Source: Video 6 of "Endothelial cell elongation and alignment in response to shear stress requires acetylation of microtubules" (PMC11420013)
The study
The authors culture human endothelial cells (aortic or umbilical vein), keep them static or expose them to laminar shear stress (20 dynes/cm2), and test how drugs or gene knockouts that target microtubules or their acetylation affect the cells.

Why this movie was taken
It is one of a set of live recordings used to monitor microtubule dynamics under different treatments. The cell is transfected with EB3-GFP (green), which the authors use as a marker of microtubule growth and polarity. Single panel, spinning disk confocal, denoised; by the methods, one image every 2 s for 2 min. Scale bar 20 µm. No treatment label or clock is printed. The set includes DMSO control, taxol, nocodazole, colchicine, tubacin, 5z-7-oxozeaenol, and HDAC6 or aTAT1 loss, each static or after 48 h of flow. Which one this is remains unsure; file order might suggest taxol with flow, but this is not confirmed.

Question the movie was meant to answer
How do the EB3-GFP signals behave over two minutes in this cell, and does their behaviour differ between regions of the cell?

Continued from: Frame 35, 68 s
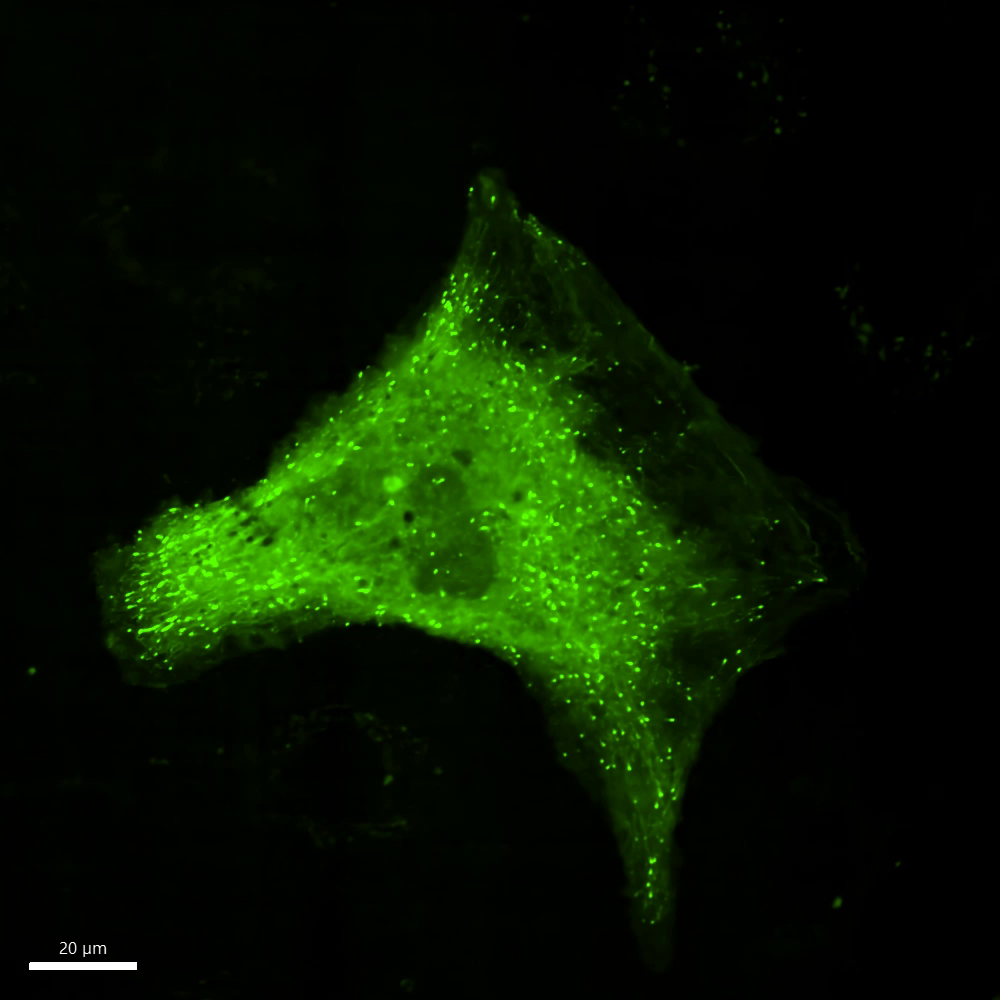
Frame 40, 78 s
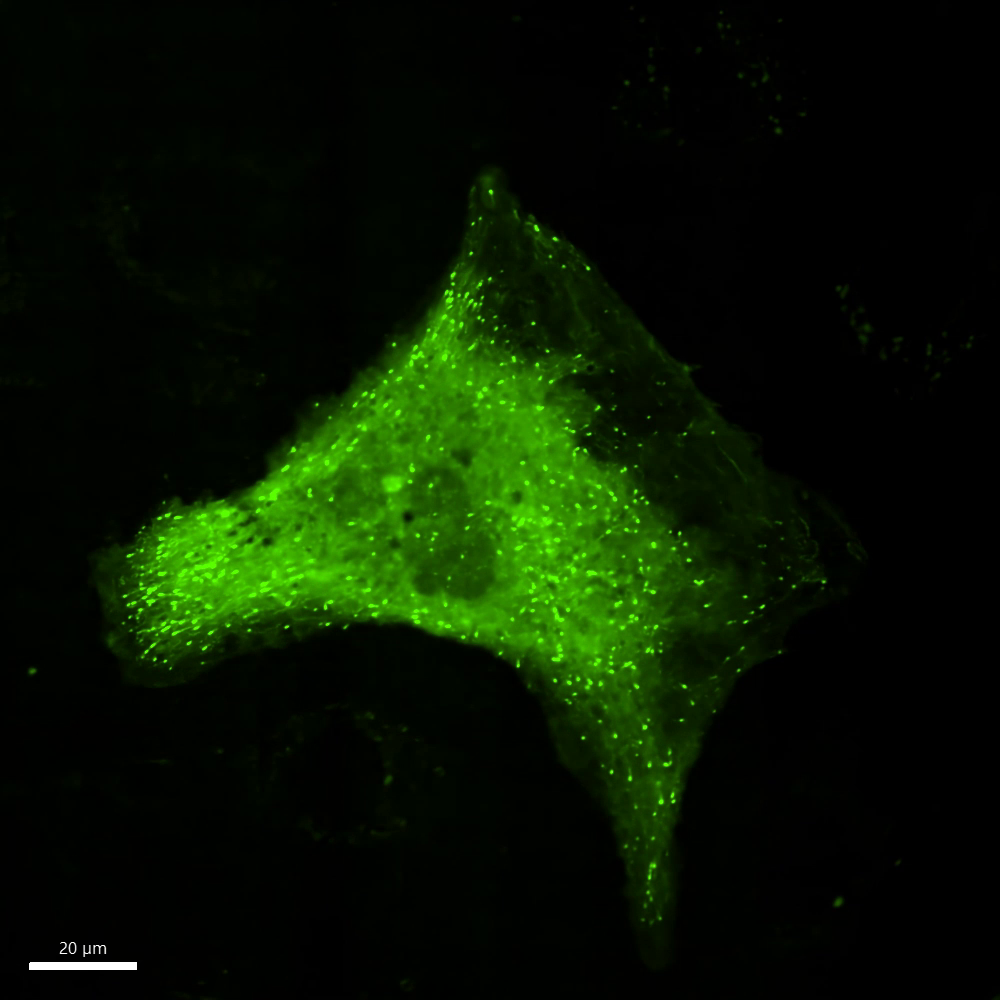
Microtubule ends over the nucleus keep growing, and some can be followed through the interval. Of the close pair of EB3 dots over its upper part at 68 s, one continues and the other is lost, while several dots over the middle and lower nucleus advance by about 1-1.5 µm along different headings. That fits this cell's slow growth and shows no common direction over the nucleus. In the broad protrusion and lower narrow arm, by contrast, most ends still move outward.

The upper corner stops extending by about 72 s, having gained roughly 2 µm since 48 s. The bright EB3 end keeps growing up the tip after the edge has stopped, about 5 µm behind it, so edge movement and end growth are not locked together.

The sparse lamella is not static: more dots lie along its margin near the upper corner, and several short marks now surround the persistent one at its far corner. This fits different ends reaching shared sites, though focus could contribute. In the narrow arm the axial file moves toward the arm's end and EB3 remains near its outer limit, and the broad protrusion keeps its aligned ends and sparse rim.

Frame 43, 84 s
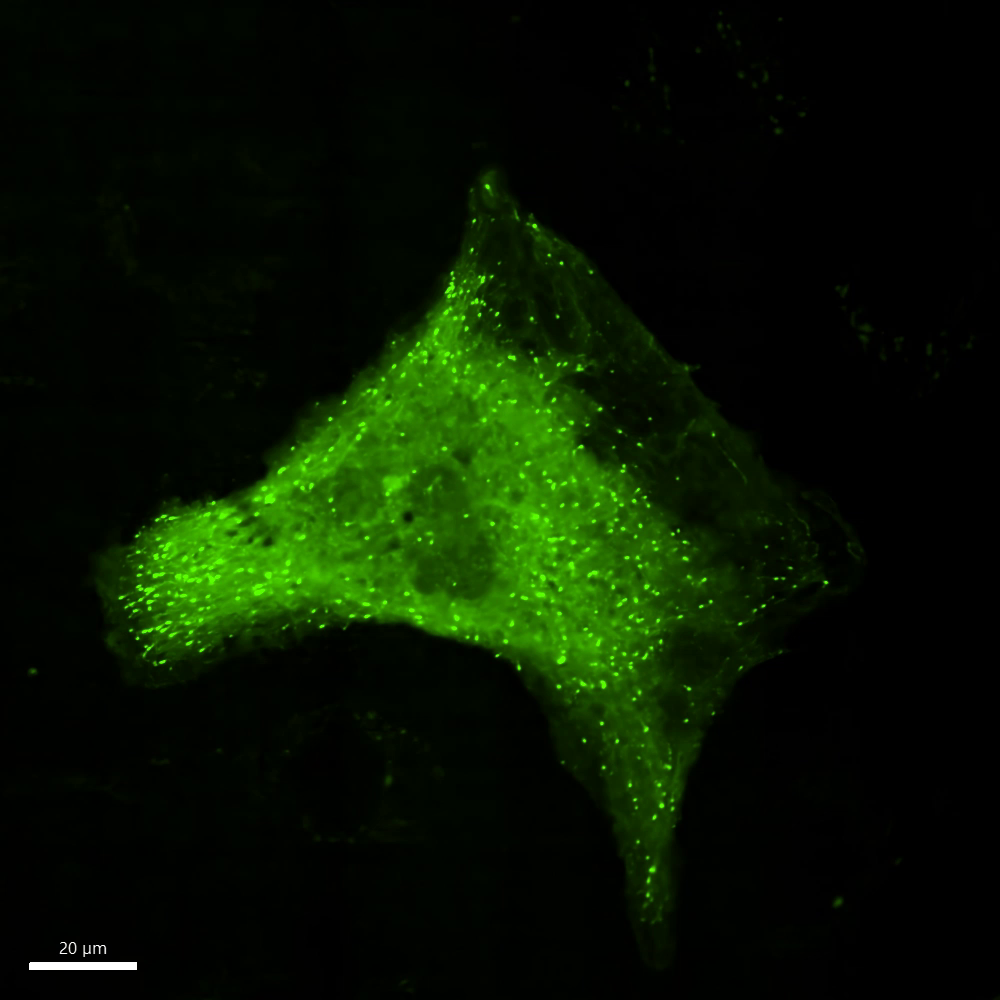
Microtubule ends over the nucleus keep growing at this cell's slow pace. A small group of EB3 dots near the middle of the nucleus shifts only about 0.6-1.1 µm over these 6 s, which is 6-11 µm per minute. These ends are therefore not paused; they move about as fast as ends elsewhere in this cell, and look slow only against the 10-20 µm per minute common in other cells. Slower growth with short caps fits partial suppression by taxol, though EB3 level or cell-to-cell variation could also matter.

In the broad protrusion and the lower narrow arm, nearly all dots with a clear heading still move outward. At the upper corner, one bright EB3 end continues to grow up the now stationary tip.

In the sparse lamella, fine EB3-lined filaments near the upper corner and along the outer margin are more distinct, while fewer bright dots stand out at that margin. Some ends there may have lost their caps, leaving lattice label visible, but a slight focus change would look similar. The far-corner mark remains. In the narrow arm the axial file stays but the marks at its outer limit weaken, consistent with caps shrinking as ends stall. The broad protrusion keeps its alignment and sparse rim.

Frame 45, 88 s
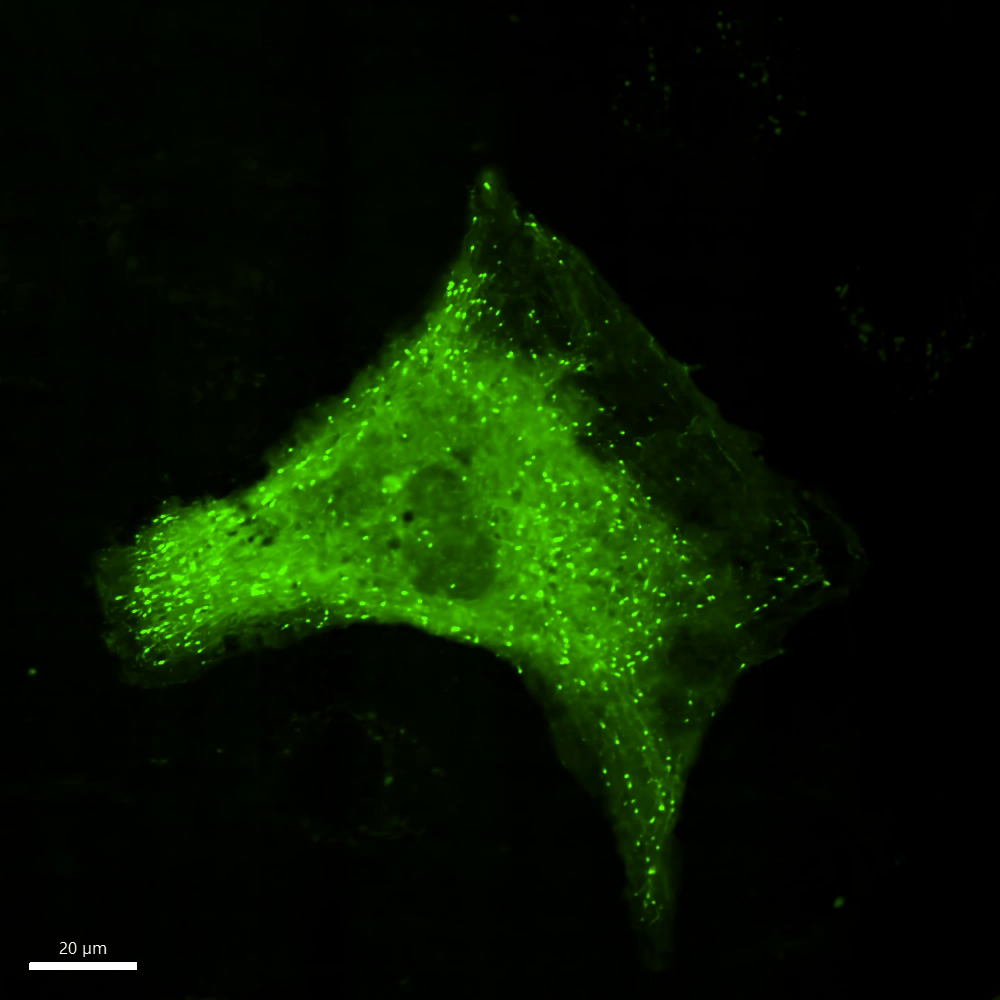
Microtubule growth continues, and brief pauses can now be told from slow growth over the nucleus. In the small group near its middle, two EB3 dots advance a further 0.6-0.7 µm in these 4 s, as growing ends do in this cell, while a third stays within about 0.1 µm after moving during the previous 6 s. A few other dots over or beside the nucleus also hold this still. An end can evidently stop for several seconds and keep its cap. Such pauses also occur in untreated cells, so they do not by themselves show taxol's effect; the low growth speed is the better candidate.

In the broad protrusion and the lower narrow arm most ends still move outward. In the narrow arm, fine EB3-lined filaments run along the axis, and marks toward its outer limit are again distinct. The weakening at 84 s therefore need not mean lasting cap loss; new arrivals, rescue or a focus change could restore them. At the upper corner, the EB3 end is still advancing up the tip. The far-corner mark in the sparse lamella persists while an isolated dot near its outer margin disappears. The broad protrusion keeps its alignment and sparse rim.

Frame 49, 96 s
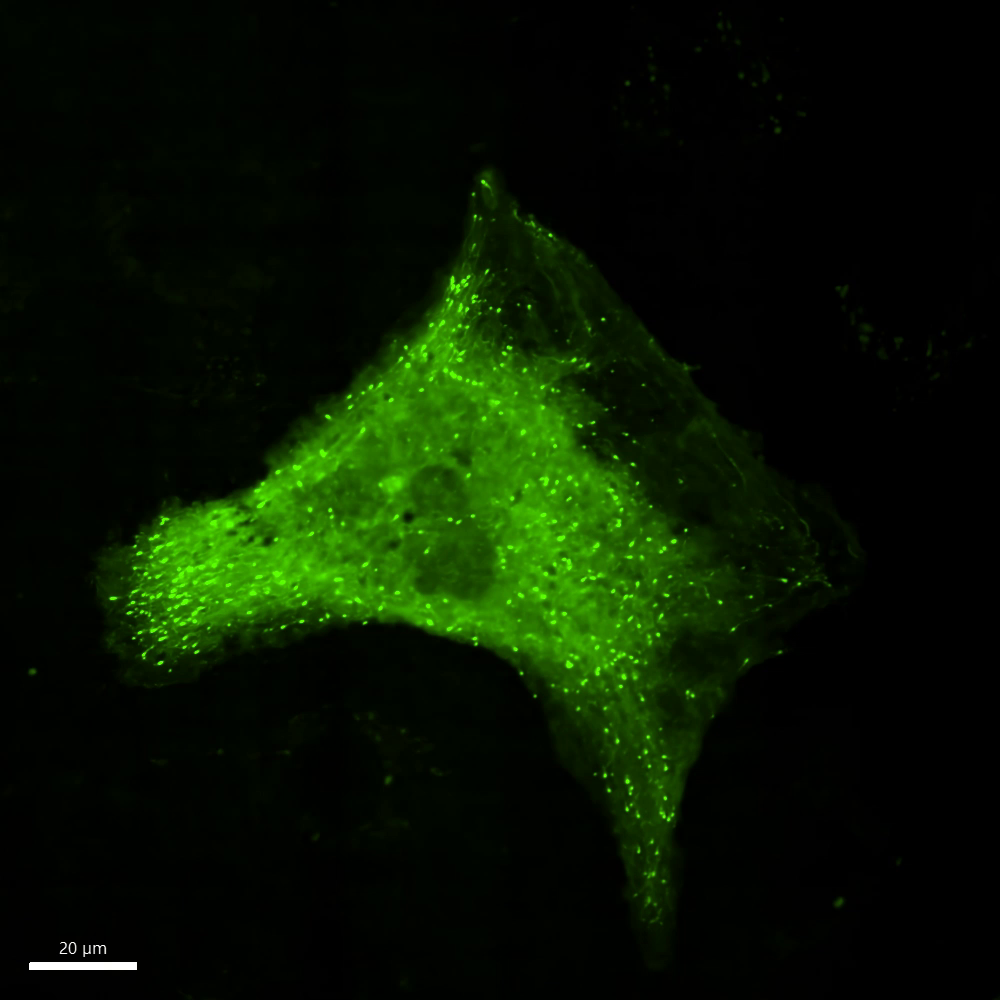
Microtubule ends over the nucleus keep advancing, each on its own heading. One EB3 dot of the earlier middle group moves another 1.3 µm toward the lower nucleus in these 8 s, and its companion moves about 0.9 µm to one side, so both are growing. The dot over the lower nucleus is gone. Dots now gathered at the nuclear waist do not share a heading: two move toward one side while a third moves the opposite way. Microtubules crossing the nucleus there therefore lie in opposed orientations, rather than carrying ends along one track. A short row of dots in the upper cell body could likewise be ends on several microtubules that happen to line up.

The extensions contrast with this. In the broad protrusion and lower narrow arm, most ends move outward, so polarity is ordered there and mixed around the nucleus.

In the sparse lamella, the far-corner marks are dimmer, while fine EB3-lined filaments still converge there. Some ends may have lost their caps at this shared endpoint, though focus could contribute. At the upper corner, the EB3 end is now about 3 µm behind the tip's edge, which has hardly moved since 72 s. The arm keeps its axial files and the cluster at its outer limit.

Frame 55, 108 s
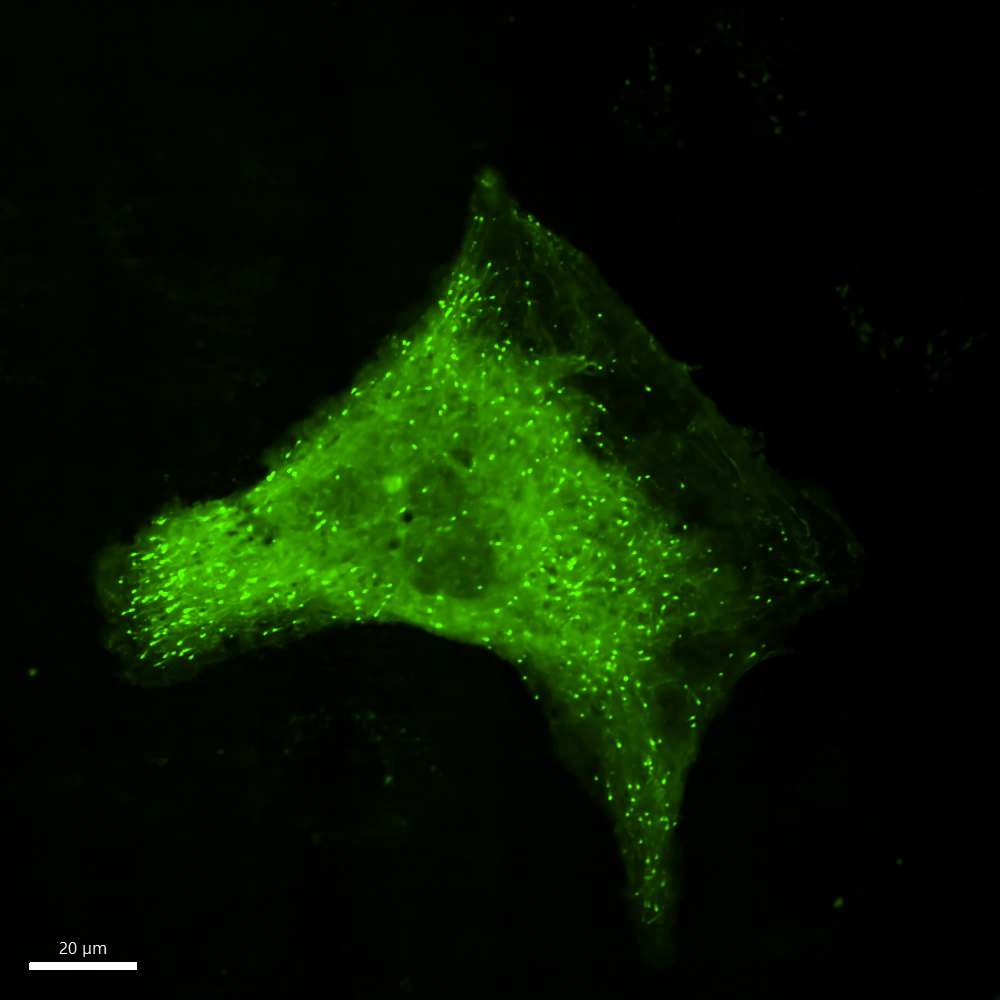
Microtubule ends keep growing, and the arrangements seen at 96 s open up because each end follows its own path. At the nuclear waist, two EB3 dots move about 2 µm and 1.7 µm toward one side while a third creeps the other way, so the group spreads rather than vanishes. The dots of the upper-body row also separate along different headings, so the row was probably a chance alignment of ends on different microtubules, not one shared track. Another end continues across the lower nucleus, covering nearly 2 µm in these 12 s.

Bright dots in the upper body become somewhat more numerous after a dip at about 84-98 s, returning to their earlier level. This is not a burst; a brief loss of ends or a small focus change could explain the dip.

In the sparse lamella, the far-corner marks are bright again from about 100 s as ends moving outward reach them, which supports successive arrivals at a shared endpoint. EB3 in the upper corner's tip has weakened instead, so the end that grew into it may be losing its cap. In the lower arm and the broad protrusion, most ends still move outward, and their stopping bands stay where they were.

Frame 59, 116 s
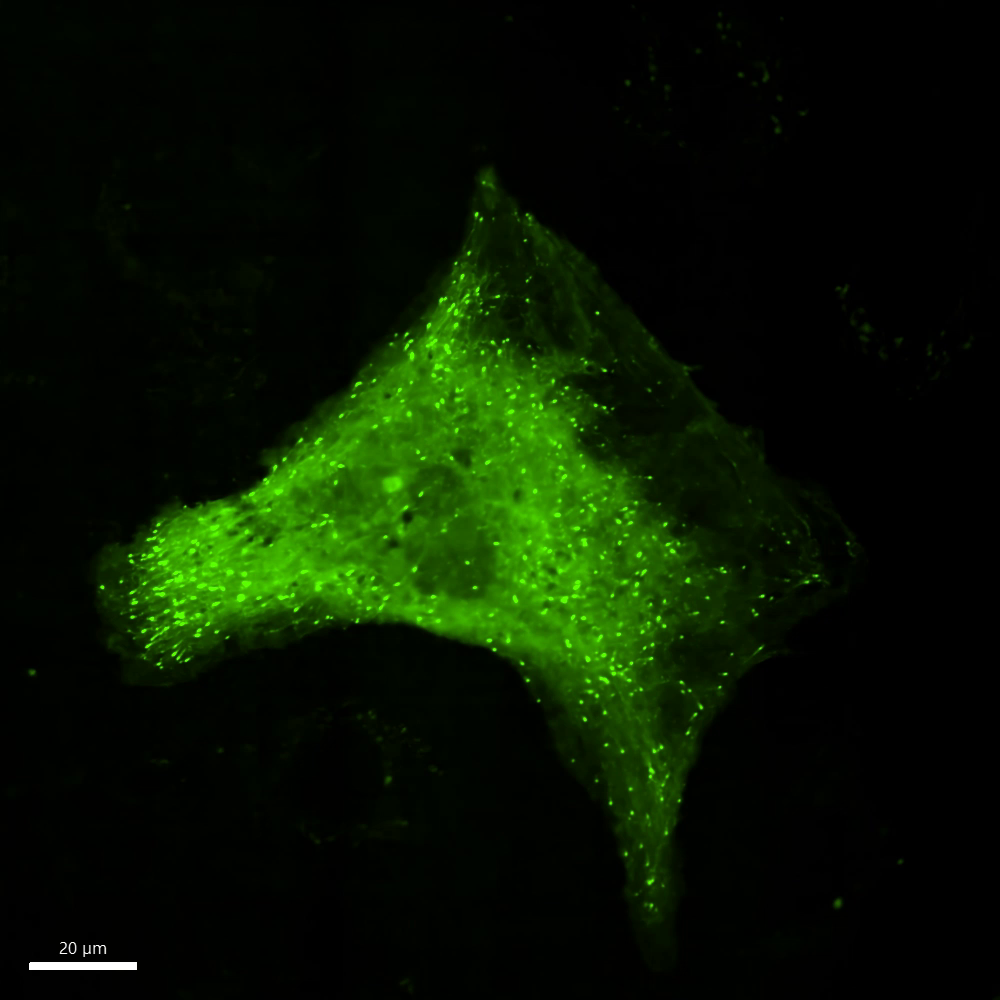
Microtubule growth nears the end of the recording much as it began, slow, steady and outward in the extensions. The short EB3-lined streak at the lower nuclear edge is an end that has been crossing the lower nucleus since about 76 s. It moves roughly another 2 µm in these 8 s, with EB3 trailing behind it. Two dots over the lower nucleus that look still also advance by about 1 µm each, so neither is clearly paused. The upper body stays dotted without building up to unusual numbers.

The regions still differ. In the broad protrusion, most ends move outward and stop short of the margin, while a few, no more than at the start, reach the rim. That supports a stable but leaky limit to growth. In the sparse lamella, the far-corner marks persist and faint EB3 appears at the rim beyond them. The narrow arm keeps its axial file of outward-moving ends, with fewer marks near its outer limit.

Nearly two minutes of continued growth rule out complete arrest. Directed growth at a low speed is what partial suppression by taxol could produce, but flow acts on this cell as well and one cell cannot separate them.

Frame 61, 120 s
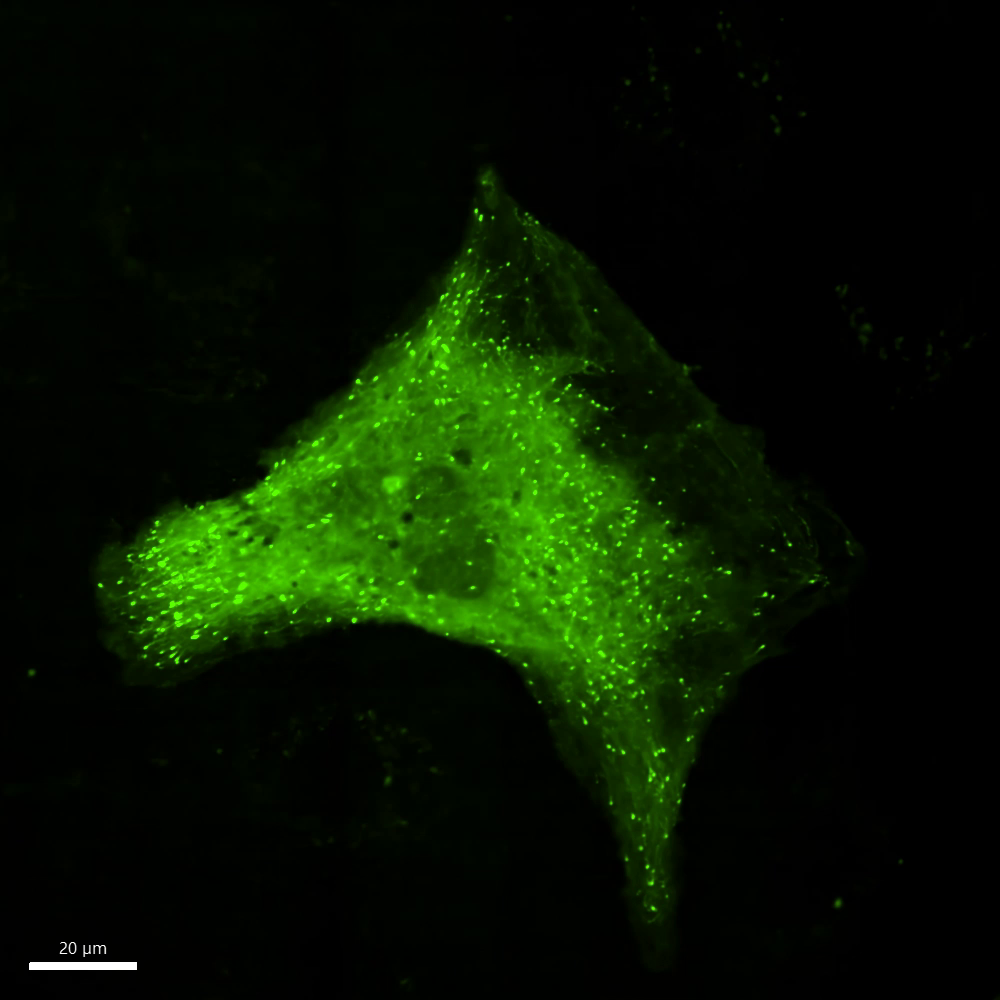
The growing-end population changes little over these last 4 s because growth is slow, not because ends have stopped. Over the nucleus, two EB3 dots above its lower part and one near its upper left edge move about 0.4-0.6 µm, which is 6-9 µm per minute and normal for this cell. Followed back to 110 s, each has advanced steadily by about 1 µm or slightly more, so these are growing ends rather than paused ones. The end that made the streak at the nuclear edge is still there as a dot, with its tail fainter.

In the sparse lamella, the far-corner row has thinned to fewer marks, probably as some ends lost their caps, while EB3 at the upper corner persists weakly. The narrow arm keeps its file, and the broad protrusion its aligned ends, most of them still moving outward.

Across two minutes, the regions differ mainly in direction and arrangement: ends run outward in the protrusion and arms but along mixed headings in the body and over the nucleus. Where ends clearly advance, their speeds are similar, about 6-7 µm per minute, with the far corner perhaps slightly slower.

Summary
Microtubules grow by adding tubulin at their plus ends. EB3 binds the young cap there and leaves as the cap matures, so a steady number of advancing dots implies that ends which stop growing are replaced. This cell, labelled taxol plus flow in the paper's side-by-side movie, does that for two minutes. The number of EB3 dots stays within about 6% of its mean, without a burst or collapse, while the dots advance at roughly 6-7 µm per minute. In the broad protrusion and the two narrow arms most move outward; in the body and over the nucleus headings are mixed. A few dots over the nucleus pause for several seconds (84-88 s), but most that look still are growing slowly. The protrusion's ends mostly stop short of its rim, with a few beyond at all times, and the lower arm's outermost ends stop about 9 µm behind its end. At the far corner of the sparse lamella, marks fade and return (28-42, 62-66, 92-100 s), probably as successive ends arrive. The upper corner extends about 2 µm between 48 and 72 s. The centrosome-like focus shifts by less than 1 µm.

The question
Largely answered for this cell. EB3 signals advance along straight paths and keep turning over, and dim neighbouring cells keep their pattern, so stage drift does not explain it. Direction differs between regions: about 80% of dots with a clear heading go outward in the protrusion, about 90% in the lower arm and about 70% in the upper arm, with no strong common direction in the body or over the nucleus. Speed differs little where it could be measured. Compared with the paper's control cell under flow, where dots advance near 19 µm per minute, growth here is about a third as fast and comets are shorter. Untreated umbilical vein cells averaged 11 µm per minute elsewhere (PMC3672205). Taxol probably slows growth here without stopping it, but this rests on one cell per condition, and EB3 level or cell shape could contribute. The same source notes that low paclitaxel doses can raise microtubule dynamicity in endothelial cells, so dose matters.

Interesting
1. The upper corner narrows and extends about 2 µm, mostly between 48 and 72 s. The bright EB3 end that grows up this tip is still more than 5 µm behind the edge when the extension stops, and keeps growing until about 96 s. Ends therefore seem to follow the new space rather than push it. The order is fairly certain, the cause unknown. Test by imaging EB3 with actin while acutely blocking either polymer.

2. The centrosome-like focus does not look like a main source of growing ends. About 13 EB3 dots lie within 8 µm of it, against about 23 in an equal area on the other side of the nucleus, and nearby dots move toward it almost as often as away. Many microtubules may start elsewhere; endothelial cells can polarize without centrosomes, using non-centrosomal microtubules (PMC5898915). Confidence is low to moderate, because haze and focus matter. Test with γ-tubulin, CAMSAP2 and Golgi markers during nocodazole washout.

3. Ends stop short of the margin in two extensions: only four to seven dots lie within 4 µm of the protrusion's rim at any time, and none lie in the last 8 µm or so of the lower arm at the times measured. Actin flow or cortical factors could limit them, and slow growth could add to this. The pattern is fairly certain, its cause unknown. Test with actin and adhesion markers, tracking ends before and after actin disruption, with and without taxol.

